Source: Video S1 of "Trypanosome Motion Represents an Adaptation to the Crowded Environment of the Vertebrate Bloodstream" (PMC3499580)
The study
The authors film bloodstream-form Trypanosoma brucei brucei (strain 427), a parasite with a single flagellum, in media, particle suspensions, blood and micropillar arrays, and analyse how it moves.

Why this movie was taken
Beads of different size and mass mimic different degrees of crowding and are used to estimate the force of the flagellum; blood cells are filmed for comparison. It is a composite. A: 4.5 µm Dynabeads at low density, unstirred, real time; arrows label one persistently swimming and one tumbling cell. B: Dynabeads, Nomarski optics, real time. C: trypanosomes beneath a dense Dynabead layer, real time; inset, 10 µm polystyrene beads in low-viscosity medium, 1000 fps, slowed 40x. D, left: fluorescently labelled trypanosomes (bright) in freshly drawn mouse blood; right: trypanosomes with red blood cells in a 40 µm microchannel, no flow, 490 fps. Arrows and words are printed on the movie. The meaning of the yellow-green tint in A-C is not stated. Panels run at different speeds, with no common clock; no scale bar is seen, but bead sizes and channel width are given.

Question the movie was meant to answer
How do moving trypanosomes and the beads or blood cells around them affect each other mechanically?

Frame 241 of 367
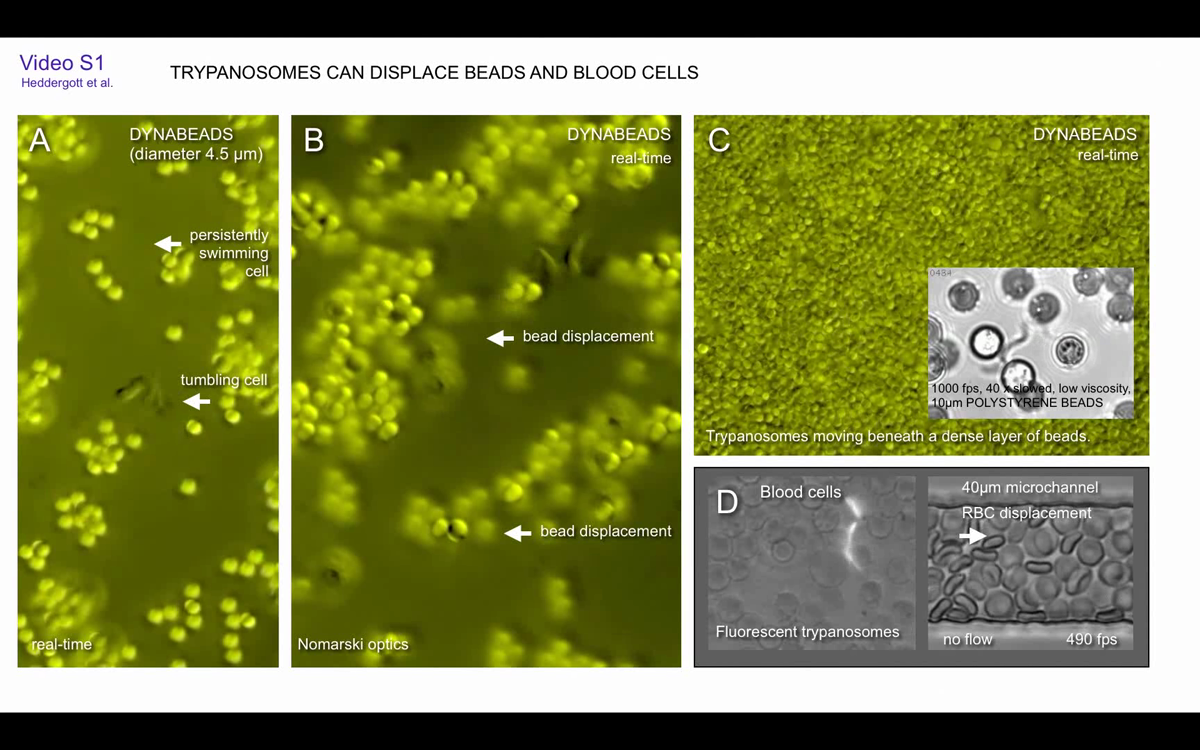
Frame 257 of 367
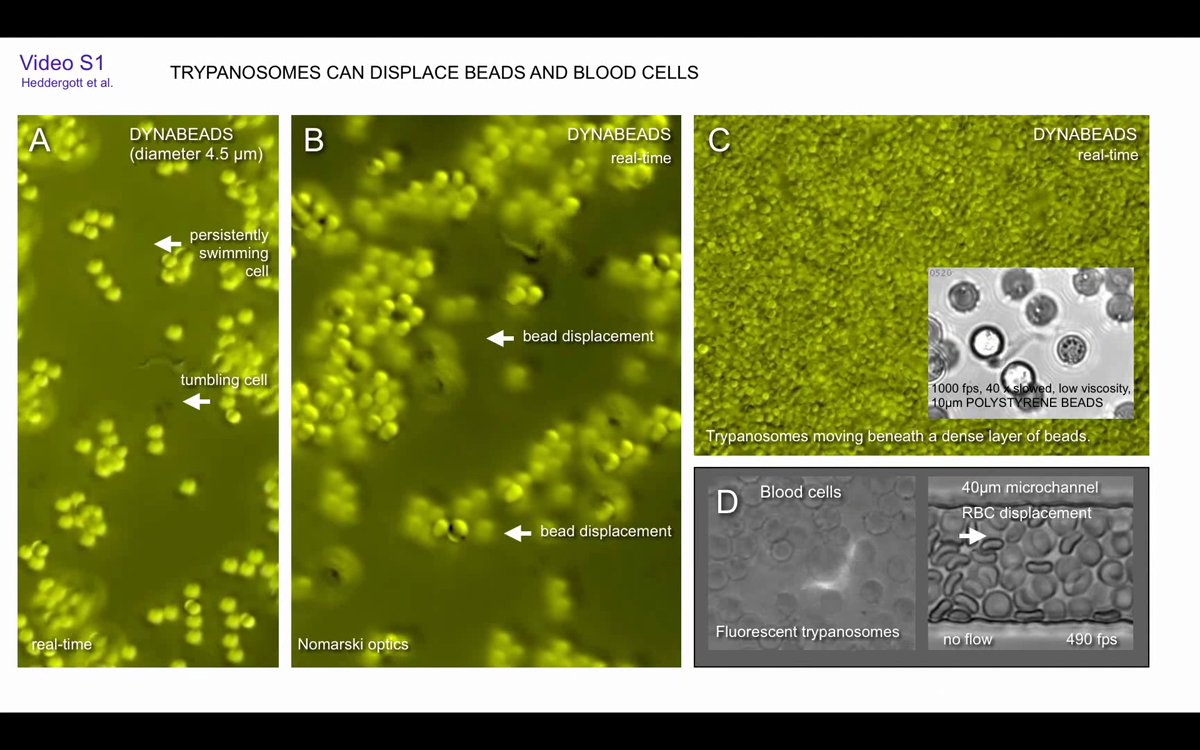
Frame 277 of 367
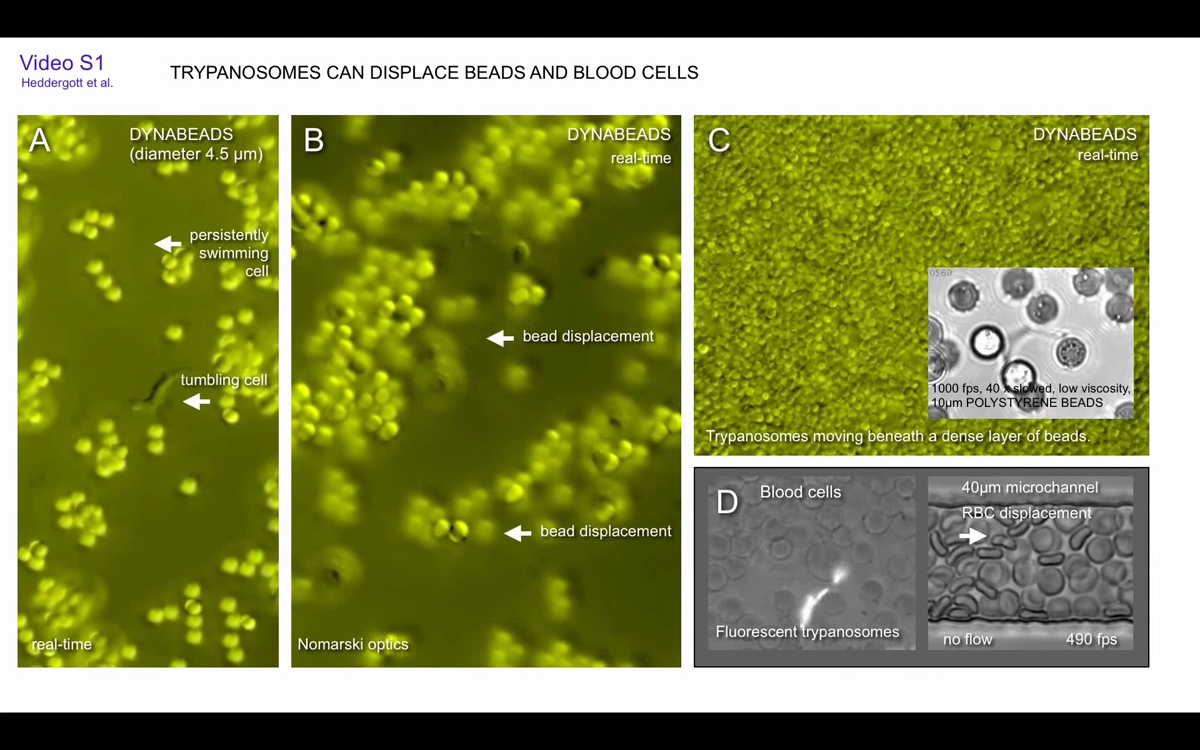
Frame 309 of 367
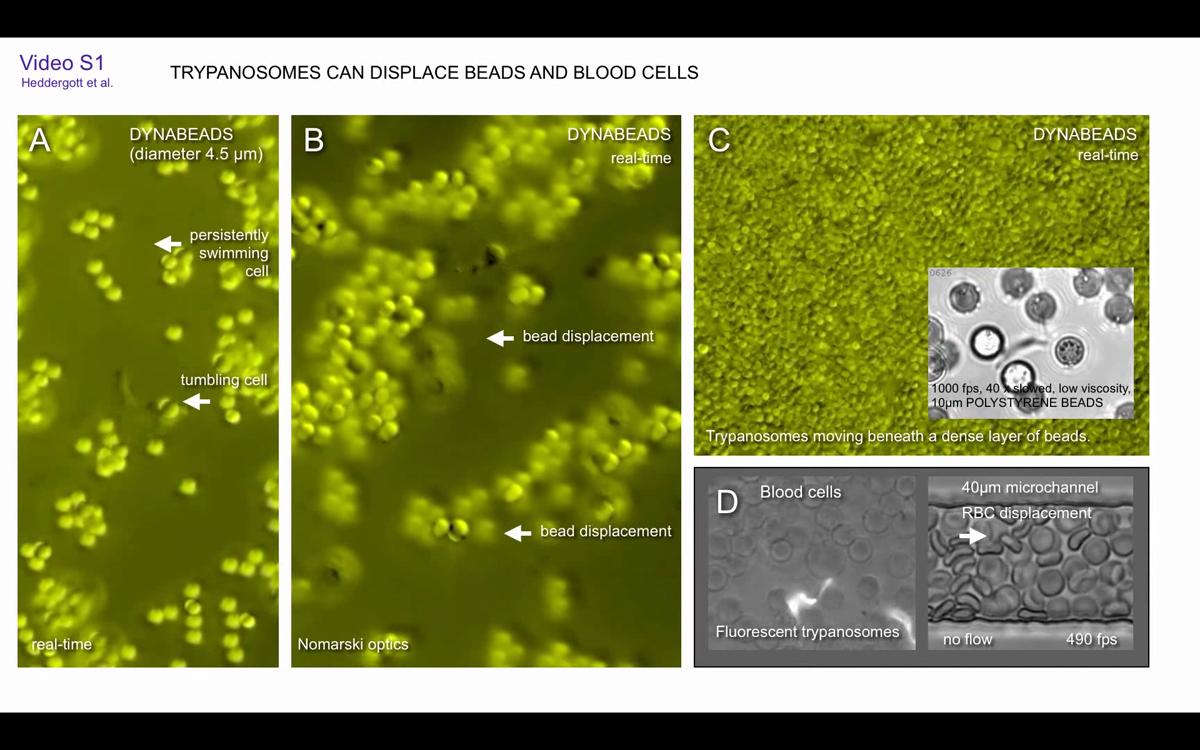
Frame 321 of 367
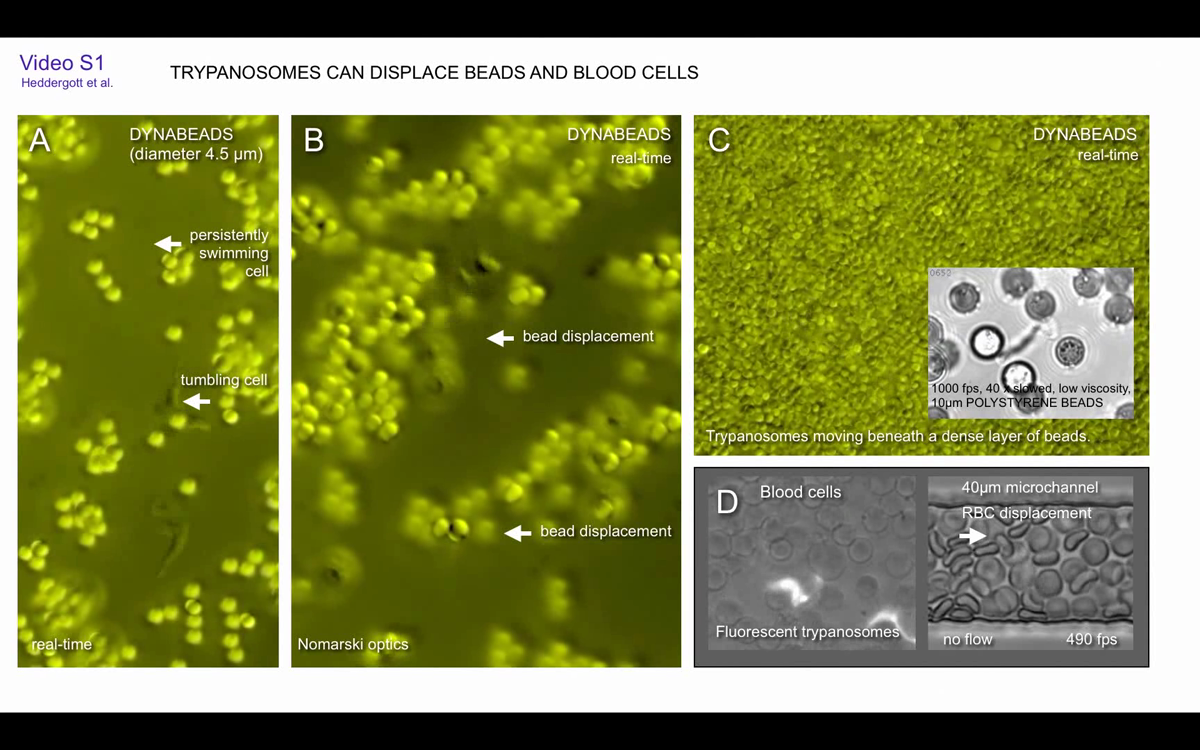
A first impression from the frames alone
Two large beads part in steps that opposite swings do not undo: ratchet or advancing wedge. Seen: the spacing is nearly constant until about 225, then grows in steps (225-241, 309-356) to about three quarters of a bead diameter more, without return, while the process swings both ways between the beads. At low Reynolds number a purely reciprocal push and pull would tend to undo itself. Two explanations compete: asymmetric power and return strokes, or one-way contact with a body that is steadily emerging from between the bright beads (dark, thicker stretch from about 309). The second needs no special beat and was under-weighted in the summary.

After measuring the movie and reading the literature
Parasite's whip shoves two beads apart by turns
In one clip of one trypanosome, two 10-micrometre beads in its path are pushed outward mostly one at a time as its flagellum sweeps from side to side, and end about 8 micrometres further apart.

This is one trypanosome and one pair of free 10 µm beads. Two things could not be settled: whether the flagellum touches the beads or moves them through the fluid, and whether the result repeats. The other two movies opened contain no free large beads.

The observation holds. Moving flagellum first, the cell passes a pair of bright beads and meets the upper and right-hand beads. Their centres stay 37-41 px apart for 200 frames, then reach 49.5 px by frame 241 and about 64 px at the end, 7-8 µm of extra room. They move in opposite directions, neighbours do not share the motion, and thermal motion would give about 0.15 µm. Small returns do occur: 3.6 px back against 25.6 px forward after frame 224. Early on, the flagellum only probes the pair's inner notch, without opening it.

Ratchet or wedge? A wedge by thickness fails: the body is at most about 2.3 µm wide, while the visible gap was already 3.7 µm at frame 224 and grew to 10.9 µm. A wedge should also push both beads at once. Instead, 13 outward pulses change side in 11 of 12 successions, and joint opening is 5.6 px against 18.5 px one bead at a time, less joint opening than in any of 118 time-shifted controls. The pair rocks with the sideways speed of the process (r = 0.70, p = 0.008), most clearly the right bead (p = 0.002); reference beads do not.

Against this reading: the opening rate itself is not locked to the swing (p = 0.41), nor is the upper bead alone (p = 0.14); the upper bead's contact test fails; and the two beads are mildly anticorrelated even before they part (-0.31). The advance of the body probably sets where each sweep lands, but that was not measured.

The ordinary reading is best: a sweeping flagellum displaces free beads, one side then the other, and moves on. That a push need not be undone, because contact does not pull and the cell has advanced, is inference.

The source paper uses this inset for its force estimate, at least 5 pN from a flagellar deflection. The nearest independent paper shows repeated flagellar hits ejecting one trapped bead. What I did not find printed is the alternating two-bead time course, a small addition. With the printed 1000 fps the swing is near 50 Hz, against 18.3 Hz in the paper, and peak force comes out at 33 pN, so the clock is doubtful and I claim no speeds or forces.

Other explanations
1. Advancing wedge alone, about 0.1. For: the dark body does advance, late steps (309-350) occur with it near the beads, and opening rate is not locked to the swing. Against: body at most 7.2 px = 2.3 µm wide, while the projected edge gap was 3.7 µm at 224 and reached 10.9 µm; joint opening is rarer than chance. The timing of body advance against steps was not measured successfully, so advance may well set where strokes land.
2. Hydrodynamic ratchet with unequal strokes and no contact, about 0.17. For: one bead often moves in while the other moves out; partial reversals. Against: beating close to the pair at 100-200 gave no net opening (39.2 to 38.8 px); R pulses coincide with contact onset. Not excluded.
3. Drift, Brownian motion, splice or focus artefact, about 0.03. Against: opposite directions, 7-8 µm against 0.15 µm, fitted radii of U and R changing under 1 px, reference beads not rocking with the pair.

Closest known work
PMC3499580 (opened by keyword): same clip, bead displacement by flagellar deflection; lacks the two-bead time course.
PMC4180810 (opened), nearest independent: a trapped T. brucei repeatedly hits a trapped polystyrene bead with its flagellum and kicks it out, >3.75 pN. Same: repeated hits, lasting ejection. Differs: one smaller trapped bead, cell held. Left as new: two free beads displaced alternately, in one cell.
PMC4992151 (opened by keyword): Chlamydomonas entrains 1 µm colloids in large near-field jumps; carried along, not parted.
PMC4752354 (opened by keyword): flagellar tip striking an erythrocyte briefly stops T. vivax; no bead tracking found.
PMC12136433 (keyword search only): motility model, no obstacle result found.

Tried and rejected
Drift, Brownian motion, camera shake and splices as causes. Wedge by thickness alone. U contact-onset test: failed on missing values, repaired run not significant; plain contact signal not significant for U (p = 1.0) or R (p = 0.25). Tip and body advance estimate too noisy. Template tracking of top beads hit its search limit. Forces: at the printed 1000 fps, single steps give 74-168 µm/s and 6.6-15 pN and a peak of 372 µm/s, 33 pN, above the <10 pN of PMC4180810; with the 24-frame swing, about 19 ms or 50 Hz against 18.3 Hz in the paper, this makes the clock suspect, so no force is claimed. Panels B and D viewed by eye only.

